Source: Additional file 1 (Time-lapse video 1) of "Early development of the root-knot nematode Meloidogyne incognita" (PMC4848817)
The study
The authors collect eggs of this plant-parasitic nematode, which reproduces without sperm, from infected tomato roots. They film living embryos by 4D microscopy to describe their early development and compare it with that of Caenorhabditis elegans.

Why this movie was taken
It is part of the basic description of normal development. One untreated embryo, inside its eggshell on a thin agar pad, is filmed in transmitted light (Nomarski/DIC or bright field, 40x oil objective) at about 22 °C. There is no fluorescent marker; grey levels are optical contrast only. Images were taken in 20 focal planes and one plane was chosen by hand for each time point. Single panel, after a title card. Letters mark the future anterior (a, left), posterior (p, right), dorsal (d, top) and ventral (v, bottom) sides. Frames are 30 min apart, 529 time points; the caption says 12.5 days, the label in the movie 11.5 days. No scale bar is stated; eggs average about 94 by 41 µm.

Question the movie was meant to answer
What changes can be seen in the embryo over this period, when, and where in the egg?

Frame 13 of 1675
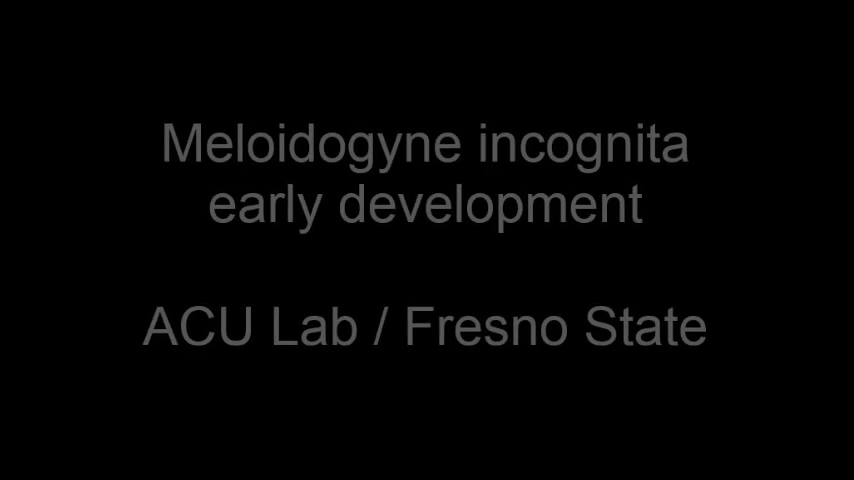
The system is a single embryo of *Meloidogyne incognita*, a root-knot nematode, sealed in an eggshell that averages about 94 by 41 µm. The shell encloses a yolky cell that must build a worm from its own stores, so cell divisions should partition existing cytoplasm rather than enlarge the embryo. In *C. elegans*, the sperm brings in the centrioles and its centrosome cues the anterior-posterior axis, which the PAR proteins then maintain so that the zygote divides unequally. *M. incognita* reproduces without sperm by mitotic parthenogenesis, so its egg must assemble a spindle and choose a posterior pole some other way, probably from maternal components or a cue linked to egg shape or meiosis.

From other work, root-knot nematode embryos cleave slowly, gastrulate, elongate into a folded worm, and moult once inside the shell before hatching as infective second-stage juveniles. This untreated recording asks when and where such changes occur; with 30 minutes between images, it can follow slow cleavage and morphogenesis but may miss fast spindle or cortical movements.

The frame is only the title card, naming the species and "early development", so no embryo is visible and its starting stage, polarity and condition cannot yet be judged.

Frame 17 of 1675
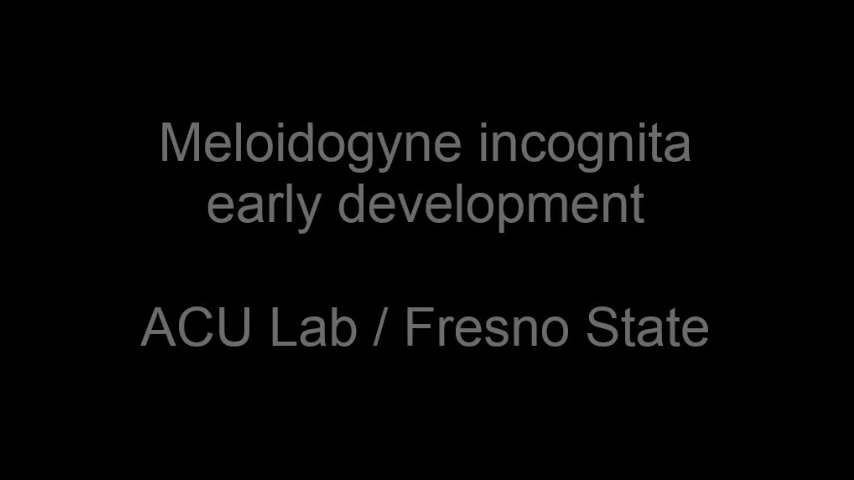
The embryo is still not in view: the title card is only fading in, so this interval shows no biology and represents no developmental time. The embryo's starting stage, polarity and health remain unknown.

When the egg appears, the first thing to settle is whether it is still a single cell or has already cleaved. In a one-celled egg, a clear nucleus among the yolk granules would suggest that meiosis is over and the egg is preparing for its first division, whereas a cleavage furrow would reveal where the spindle lies and whether the daughters are unequal. The orientation letters would not by themselves show that the egg is already polarised, because they mark future sides, which the authors could assign by looking back from later stages.

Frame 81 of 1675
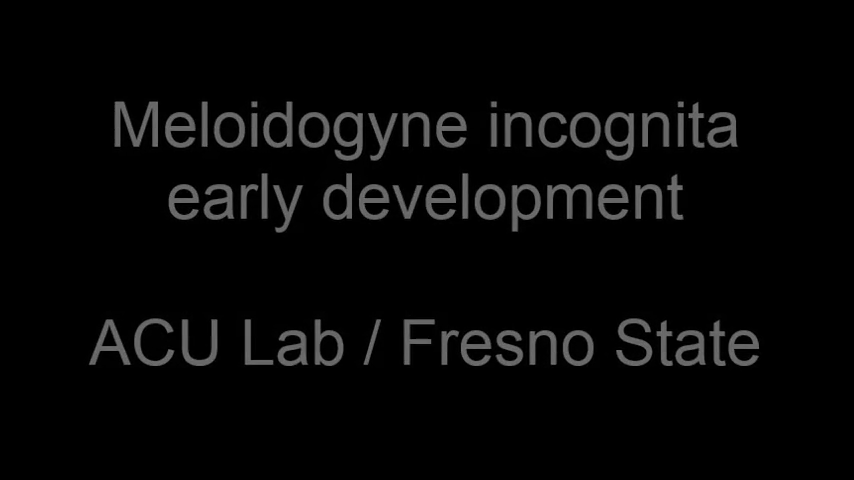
The embryo has still not appeared: the title card brightened and is now fading out, so no developmental time has passed and nothing can yet be said about cleavage, polarity or viability.

One point will matter for reading the first images. Because this egg develops without sperm, it has no paternal pronucleus to meet, so a one-celled embryo should probably show a single maternal nucleus after its meiosis-like division, rather than the two converging pronuclei seen in *C. elegans*. Two clear nuclei would therefore more likely mean that the nucleus has divided or that cleavage has already begun, and a membrane between them would separate those possibilities. With yolk granules scattering light and only one hand-picked focal plane shown, a missing nucleus could simply lie out of focus, or its envelope could have broken down for division.

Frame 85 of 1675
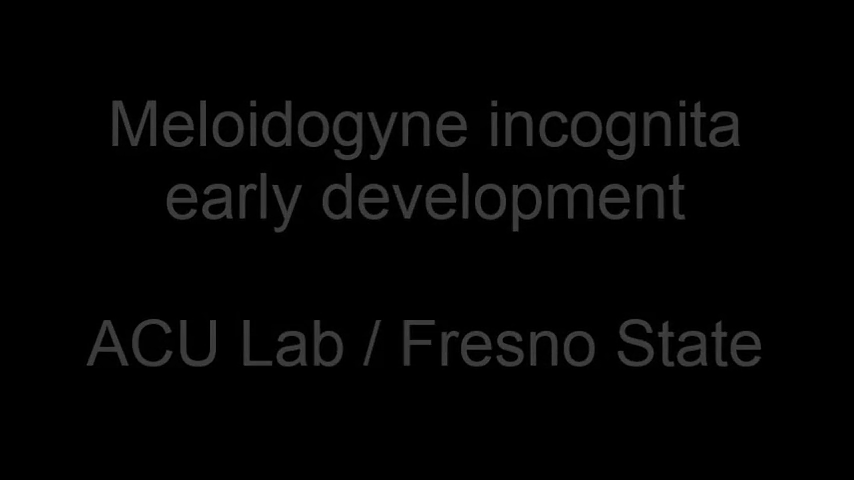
The embryo is still out of view: the title card is only fading further, so no developmental time has passed, and the stage, polarity and viability of the egg remain unknown.

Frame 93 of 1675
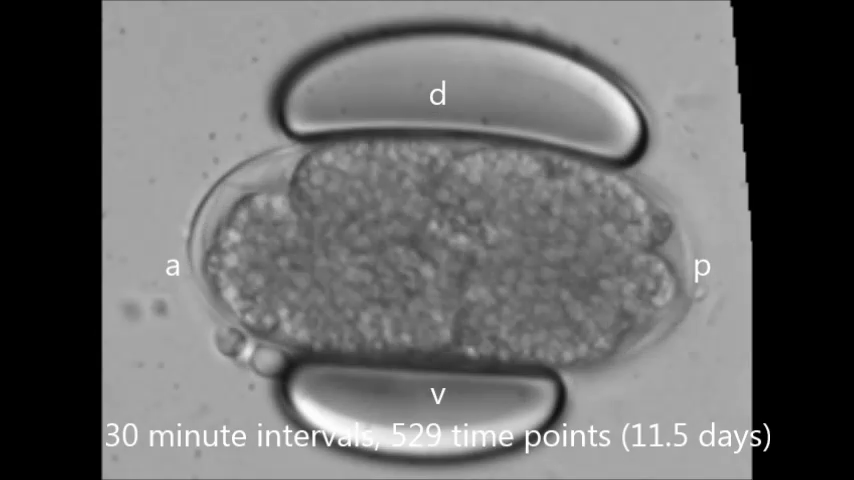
The embryo comes into view probably in the middle of its first cleavage, packed with yolk granules and partly drawn back from its eggshell. No small blastomeres, tissues or worm shape have formed, so nearly all of development lies ahead.

Half an hour earlier, in the first image, a dark line ran inward from the dorsal surface and a curved membrane rose from the ventral side, facing each other near mid-length. Two clefts closing on the same plane are what a transverse furrow should look like, although it cannot yet be followed across the yolk. The surface is also deeply lobed, with a notch on the anterior dorsal side that has moved between the two images and another at the posterior pole. A contracting actomyosin cortex could raise such lobes. Lobes alone would not prove division, because another egg filmed by the same authors becomes strongly lobed for days without dividing.

No clear nucleus is visible; it may be masked by yolk, out of focus or broken down. A small dark body in the posterior notch could be a polar body or a cell fragment. The large rounded bodies flanking the egg are outside the shell, probably bubbles, and not embryonic cells.

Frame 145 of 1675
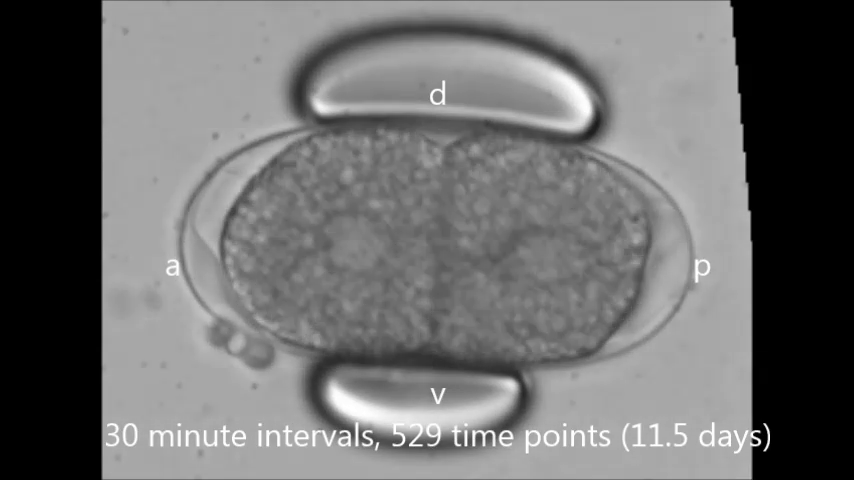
The embryo completes its first division within about an hour and a half of the first image, and a transverse membrane now separates an anterior from a slightly smaller posterior blastomere. The furrow closed at the mid-length clefts, and the pole lobes smoothed away as it finished, which ties them to cortical contraction around cytokinesis. A slightly unequal first cleavage, as in *C. elegans* and the cyst nematode *Heterodera glycines* (PMC5225516), suggests that the egg was already polarised.

A long two-cell pause followed, filling most of these roughly 9 hours. *C. elegans* blastomeres divide again within tens of minutes, so this is a very slow cycle. Cell number stayed the same while a round, yolk-free area, probably the nucleus, became clear in each cell; a change of focal plane contributes to that.

Posteriorly, the clear area has moved toward the cell's middle and now looks elongated and oblique, with a dark streak running toward the shared boundary. That could be early spindle assembly, but no chromosomes or new furrow are visible, so which cell will divide first remains open.

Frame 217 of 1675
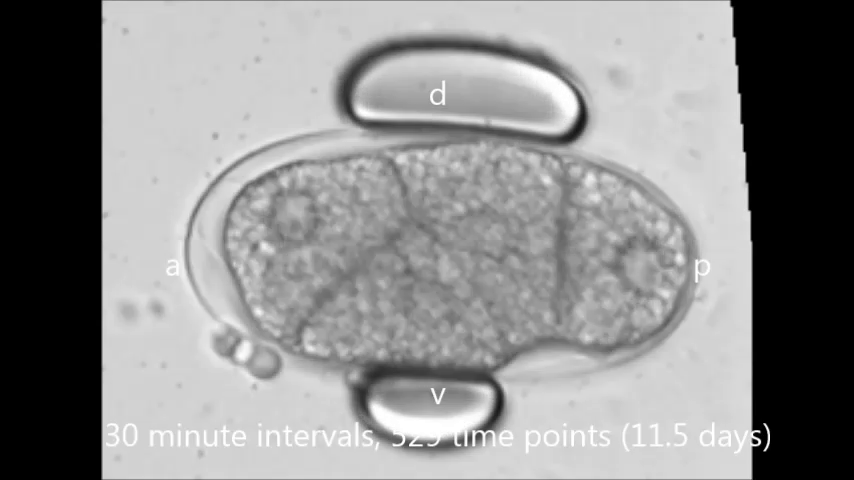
The embryo has gone from two cells to four and has rearranged them from a single file into a staggered, roughly rhomboid packing. Early in these 12 hours the posterior blastomere rounded up and bulged into its neighbour, probably as its cortex stiffened for mitosis, which supports the earlier hint of spindle assembly there. It cleaved about 2.5 hours into the interval, and the anterior cell followed about 1.5 hours later. Both furrows ran across the long axis, so both spindles probably lay lengthwise. Each cell became deeply lobed as it cleaved and smoothed within an hour or so, as at the first division.

Other work describes the same lengthwise, four-in-a-row pattern for *M. incognita* and a relative (PMC3195109), and the same posterior-first order in *Heterodera glycines* (PMC5225516). In *C. elegans* the anterior cell divides first and its spindle lies transversely.

A slower phase followed without division: the second cell from the anterior slid ventrally beneath the first, while the third moved dorsally until it touched the anterior cell. Changing adhesion and cortical tension within a confining shell could drive this.

Nuclei have re-formed near the outer poles of the end cells. The ventral–dorsal cell boundary is faint now, probably from focus rather than fusion.

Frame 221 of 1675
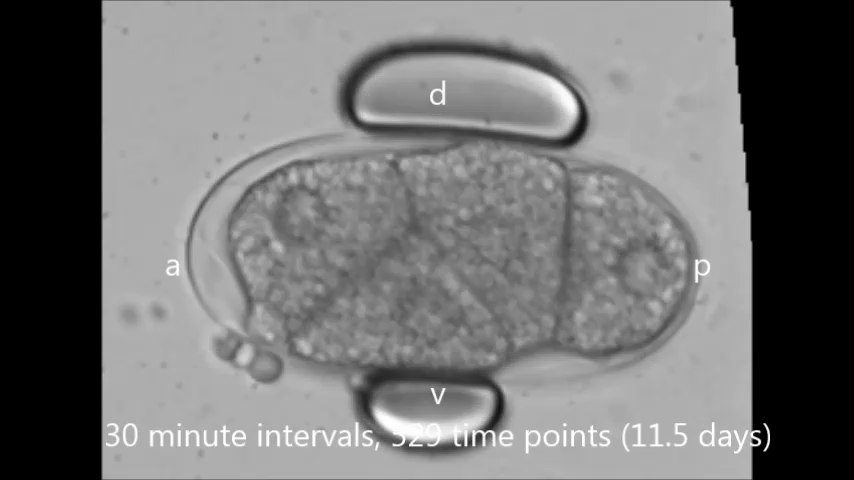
The embryo stays at four cells over this short interval, roughly half an hour to an hour, and remains in its slow interphase. Round, yolk-free nuclei persist in the two end blastomeres, and no cell shows a new furrow.

The oblique ventral–dorsal boundary is visible again, which supports my view that these cells had not fused. It also shows that the rhomboid is incomplete: in this plane the dorsal cell touches both end cells and still separates the ventral cell from the posterior one. In *C. elegans*, contacts at this stage carry Notch and Wnt signals that set cell fates; whether they do so here is unknown.

The posterior cell's border is sharper, with a small dorsal step beside it, and the anterior cell has a slight new notch at its ventral corner. Minor cortical contraction or shifting adhesion could reshape these edges, but a change of focal plane may account for much of it.

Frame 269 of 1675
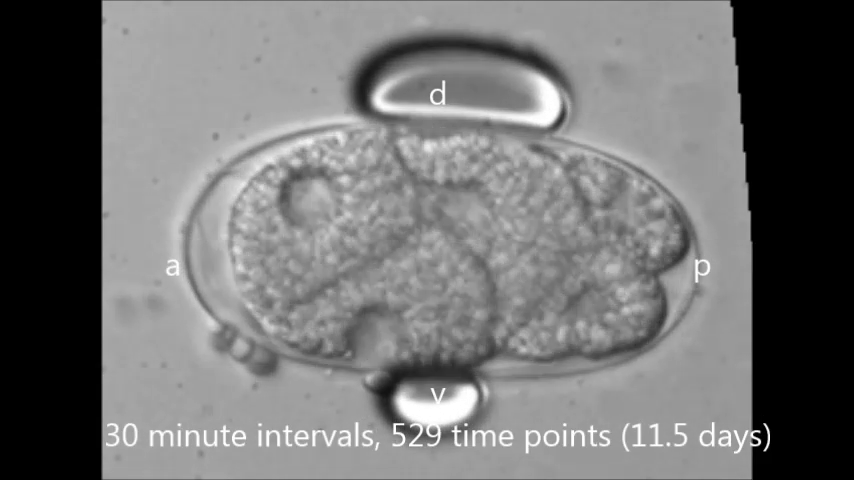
The embryo advances from four to five visible cells over about eight hours, as the posterior blastomere divides alone. Its nucleus swelled, and the cell rounded up, bulging into the dorsal cell. The clear nucleus then faded, probably as its envelope broke down for mitosis. About four hours into the interval it cleaved. The first clefts set a smooth anterior-ventral part against a heavily lobed posterior-dorsal part, so the spindle probably lay obliquely rather than straight across. Over the next two hours the lobes smoothed and the parts shifted, leaving a dorsal and a ventral daughter with a notch between them at the posterior pole. Their final stacking may therefore owe as much to movement as to the cut itself. The lobes resemble those at every earlier division, which supports cortical contraction during cytokinesis.

The anterior, dorsal and ventral cells each still show one nucleus, although sharper contrast exaggerates how clear these are. *C. elegans* divides its two anterior-derived cells first at this stage, whereas in *Heterodera glycines*, as here, the most posterior of the four cells goes first (PMC5225516). The ventral daughter now appears to reach the ventral cell, a contact that could carry signals, though focus leaves their border uncertain.

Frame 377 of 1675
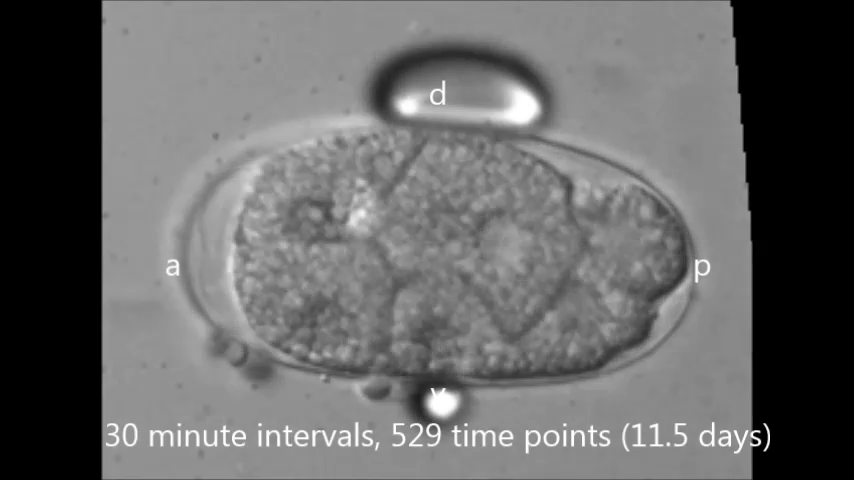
The embryo goes from five to about seven visible cells, because the anterior and ventral blastomeres divide together, and then pauses for most of these 18 hours. About two hours in, the nuclei of both cells lost their outlines and the ventral cell rounded up. Within the next hour the anterior cells became strongly lobed and a deep dorsal cleft opened, as at earlier cleavages. As the lobes smoothed, the front was left with two nuclei, one above the other, a rounded mid-ventral cell, and a new membrane-bound cell on the mid-dorsal side. The anterior blastomere probably gave the front-dorsal and mid-dorsal cells, and the ventral one the front-ventral and mid-ventral cells. These two blastomeres were the front two of the four-cell row, so they are probably sisters keeping a shared cell-cycle clock; in *Heterodera glycines* the same pair divides next, before the third cell (PMC5225516). The large dorsal cell fits that order, as it keeps a single nucleus.

In the long interphase that followed, contacts tightened and the dorsal cell came to wedge between the ventral and posterior cells. A bright granular patch grew in or beside the mid-dorsal cell; it could be a cell-free space or a nucleus seen at another level.

Now the posterior dorsal cell has become lobed, probably entering mitosis, while its ventral neighbour still shows a pale nuclear area.

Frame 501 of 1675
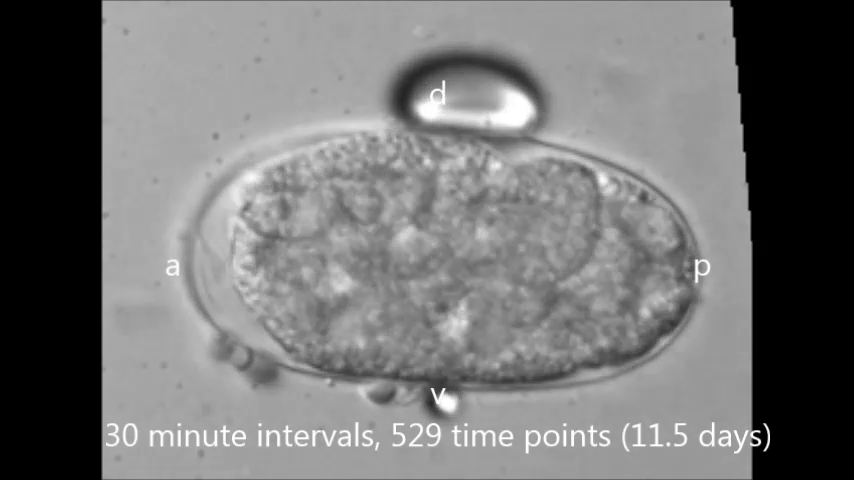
The embryo moves from about seven cells into a more finely divided state over roughly 20 hours, through two bursts of division separated by a long interphase. Within the first few hours the lobed posterior dorsal cell smoothed, and new curved boundaries then set a small cell at the pole apart from a crescent-shaped one beside the dorsal cell. This supports the mitosis I suspected, though the exact daughter number is unclear in one plane. Small granular bodies in the posterior dorsal gap could be cell fragments or the edges of cells.

For most of the next half day the front, dorsal and mid-ventral cells kept their nuclei while their contacts shifted. In the last three hours the two front cells rounded and lost their nuclei first. The mid-dorsal cell, whose own nucleus had just come into view, rounded up about an hour later, and the dorsal cell last, behind a new dorsal notch. Smaller compartments then appeared in the anterior dorsal region. A shift of focus in this period changes which membranes are seen, but the successive rounding of four cells points to a short wave of divisions. The dorsal cell, still single until now, is probably in or just past mitosis.

Several bright patches now lie among the cells; they may be small cell-free spaces, but focus could contribute.

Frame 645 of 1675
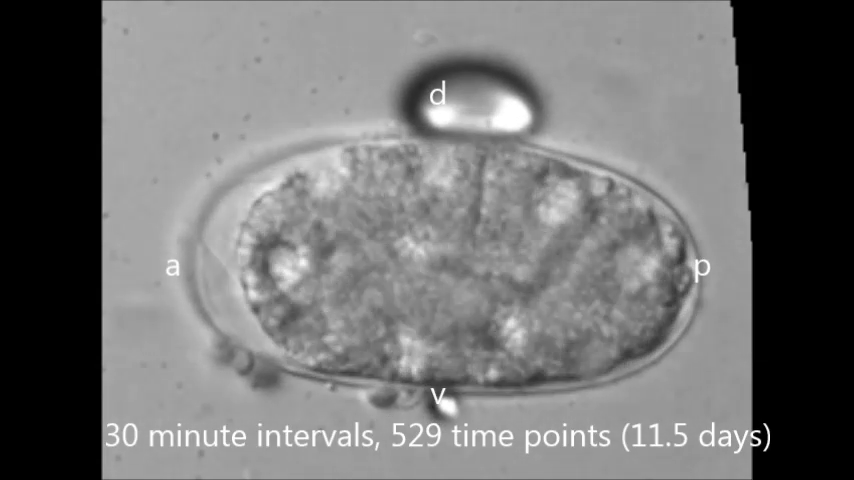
The embryo finishes its division burst and settles into many smaller cells over about 24 hours. Within the first four hours or so the rounded dorsal cell relaxed and its notch smoothed out, which fits completed mitosis. By about eight hours a posterior-ventral cell had rounded up, bulging against its neighbours. It flattened within another four hours, and nuclei then lay at the pole and ventrally, so it probably divided too, later than the anterior cells.

Nuclei re-formed in the anterior, dorsal and ventral cells through mid-interval, with transverse membranes partitioning both sides. This supports the near-simultaneous anterior divisions I inferred. The embryo did not lengthen, as expected of cleavage.

In the last eight hours several nuclear outlines blurred. Bright patches now occupy the sites of the anterior and posterior-dorsal nuclei, so my cell-free-space reading does not fit all of them; these are probably nuclei at another focus, though early mitosis is possible. No inward cell movement marking gastrulation is evident.

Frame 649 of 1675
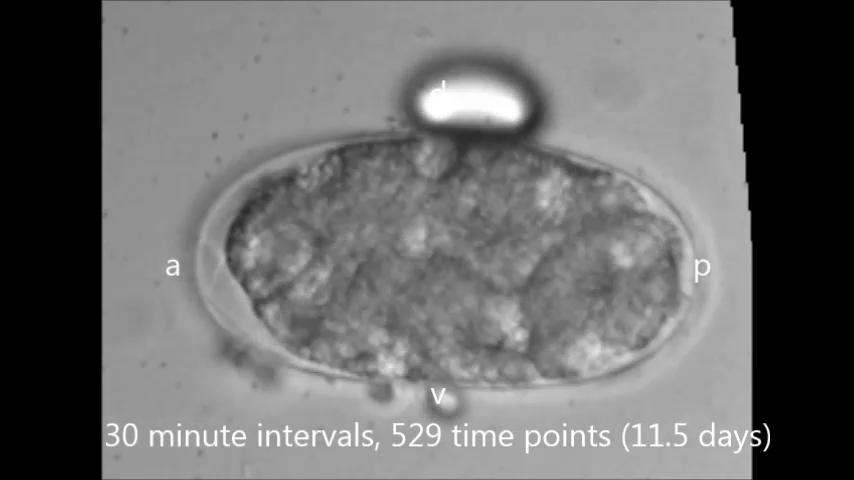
The embryo shows no division that I can establish over this half hour or so, and its cells probably remain in interphase. The eggshell edge and the bubble outside it change sharpness together, so the focal plane has shifted. That probably explains why the dorsal transverse membrane disappears and why the anterior cells now seem to fill more of the shell.

Bright patches persist near the embryo's centre, along the ventral side and in the posterior dorsal region. They are therefore bodies with real depth, which fits yolk-poor nuclear regions better than a passing mitotic state, although small spaces between cells remain possible. The anterior patch now looks like a broader, ring-like area with a second patch beside it; this could be a nucleus cut at another level or two neighbouring cells, so I do not count it as a division.

A curved boundary now outlines a large rounded posterior domain. It may be one large cell or a tightly adhering group, and nothing shows it moving inward to begin gastrulation.

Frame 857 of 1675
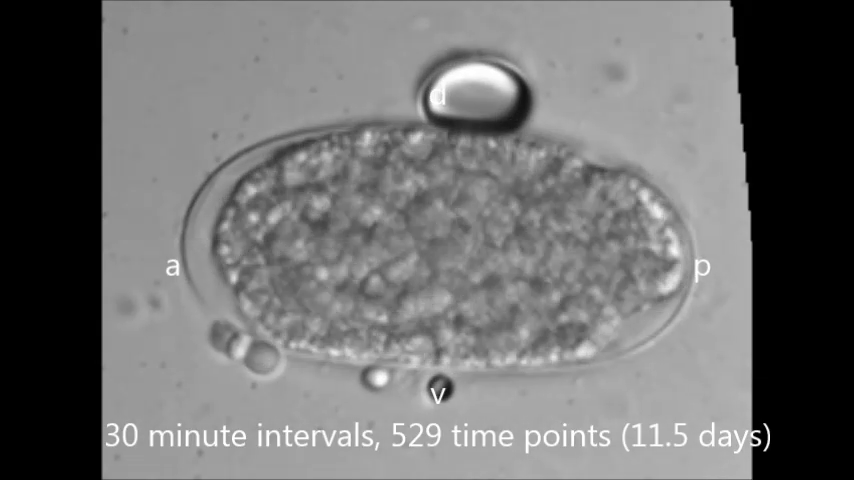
The embryo continues cleaving over nearly 35 hours, turning from a group of distinguishable blastomeres into a compact mass of many small cells, without growing. For roughly the first 9 hours it stayed largely in interphase, with round nuclei lying just beneath the dorsal surface. The mid-dorsal nucleus changed from bright to a smooth shaded disc and back as focus shifted, which supports reading the bright patches as nuclei.

A wave of divisions followed, with the anterior end turning lobed at about 9–11 hours. Near 14 hours two large mid-dorsal cells rounded up one after the other, the posterior one first, and both cleaved within about two hours. The surface lobed at the same time and a deep posterior-dorsal cleft opened. Two large cells then lay in the middle of the embryo, below two others, with smaller granular cells over them at the dorsal surface. Spindles set across the dorsal–ventral axis could have placed daughters inside, and neighbours may have spread over them; either would be a first step toward an inner cell mass. A steep focal shift could mimic part of it.

The lobes smoothed over the next 10 hours or so, leaving a much finer mosaic in which single nuclei can no longer be followed. A bright granular rim now surrounds a more mottled interior, and a space has opened beside the posterior-ventral surface. The rim could be an early outer layer, but edge optics might produce it too. No cell is followed moving inward, so gastrulation remains unproven.

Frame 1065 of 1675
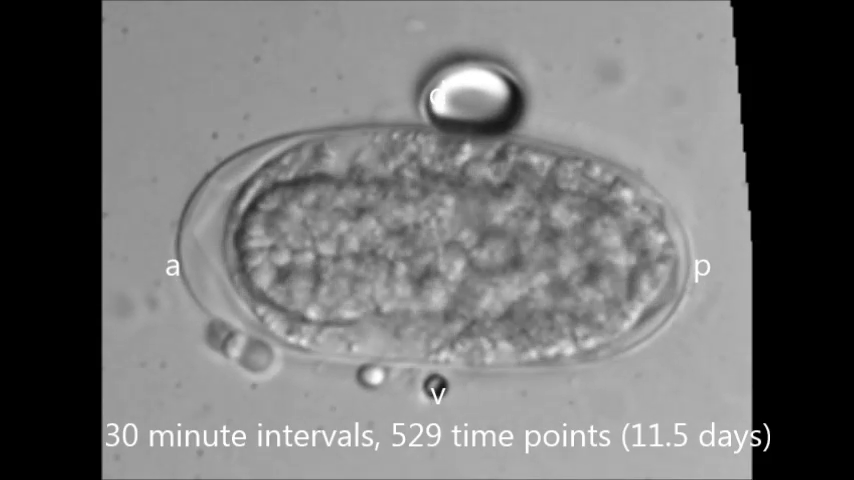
The embryo is shifting from a cell mass to a layered body, with a thin outer layer around a granular core. A dark inner boundary first appears around the anterior end after roughly 9–11 hours of this nearly 35-hour interval and extends beneath the anterior dorsal surface over the next few hours. It blurs, then strengthens over the last 11 hours and runs along the dorsal side, around the front and onto the ventral side. Its persistence supports my earlier idea of an outer layer, more than edge optics would.

Smooth, yolk-poor stretches now lie outside the core, dorsally at the front and ventrally near mid-length. This layer is probably future epidermis; the core probably includes gut and pharynx precursors. Internalisation has therefore probably occurred, by inward movement, spreading of outer cells or both, but I cannot follow a cell doing either.

The anterior end has smoothed and drawn back from the shell, as an epithelium tightening around the embryo might do. A transverse line in the posterior third, seen midway, did not persist, so I do not read it as a lasting tissue border. The embryo has not yet elongated.

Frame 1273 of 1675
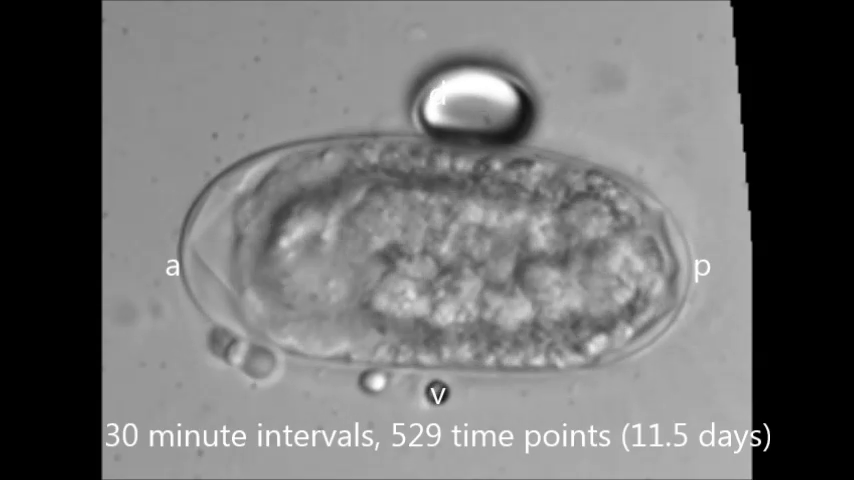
The embryo is separating a yolk-poor front from a yolk-rich rear, probably as head and pharynx tissue becomes distinct from gut. Over nearly 35 hours, the outer layer becomes a nearly continuous sheath: its inner boundary extends backward on both sides over roughly the first half, and its anterior part turns clear and thicker as the core draws back slightly. This supports a lasting epidermal layer, although most of the trunk covering is still granular.

For roughly the first 14 hours, cells at the front of the core flank a lengthwise cleft, perhaps an early pharyngeal arrangement, which is then lost from view. Over the last 5–6 hours, the front of the core turns smooth, leaving coarse, yolk-filled bodies, probably gut cells, in the rear two-thirds. Such a quick change may partly reflect focus; cells clearing or displacing yolk could explain the rest.

The embryo has neither lengthened nor folded, so tissue organisation precedes elongation here.

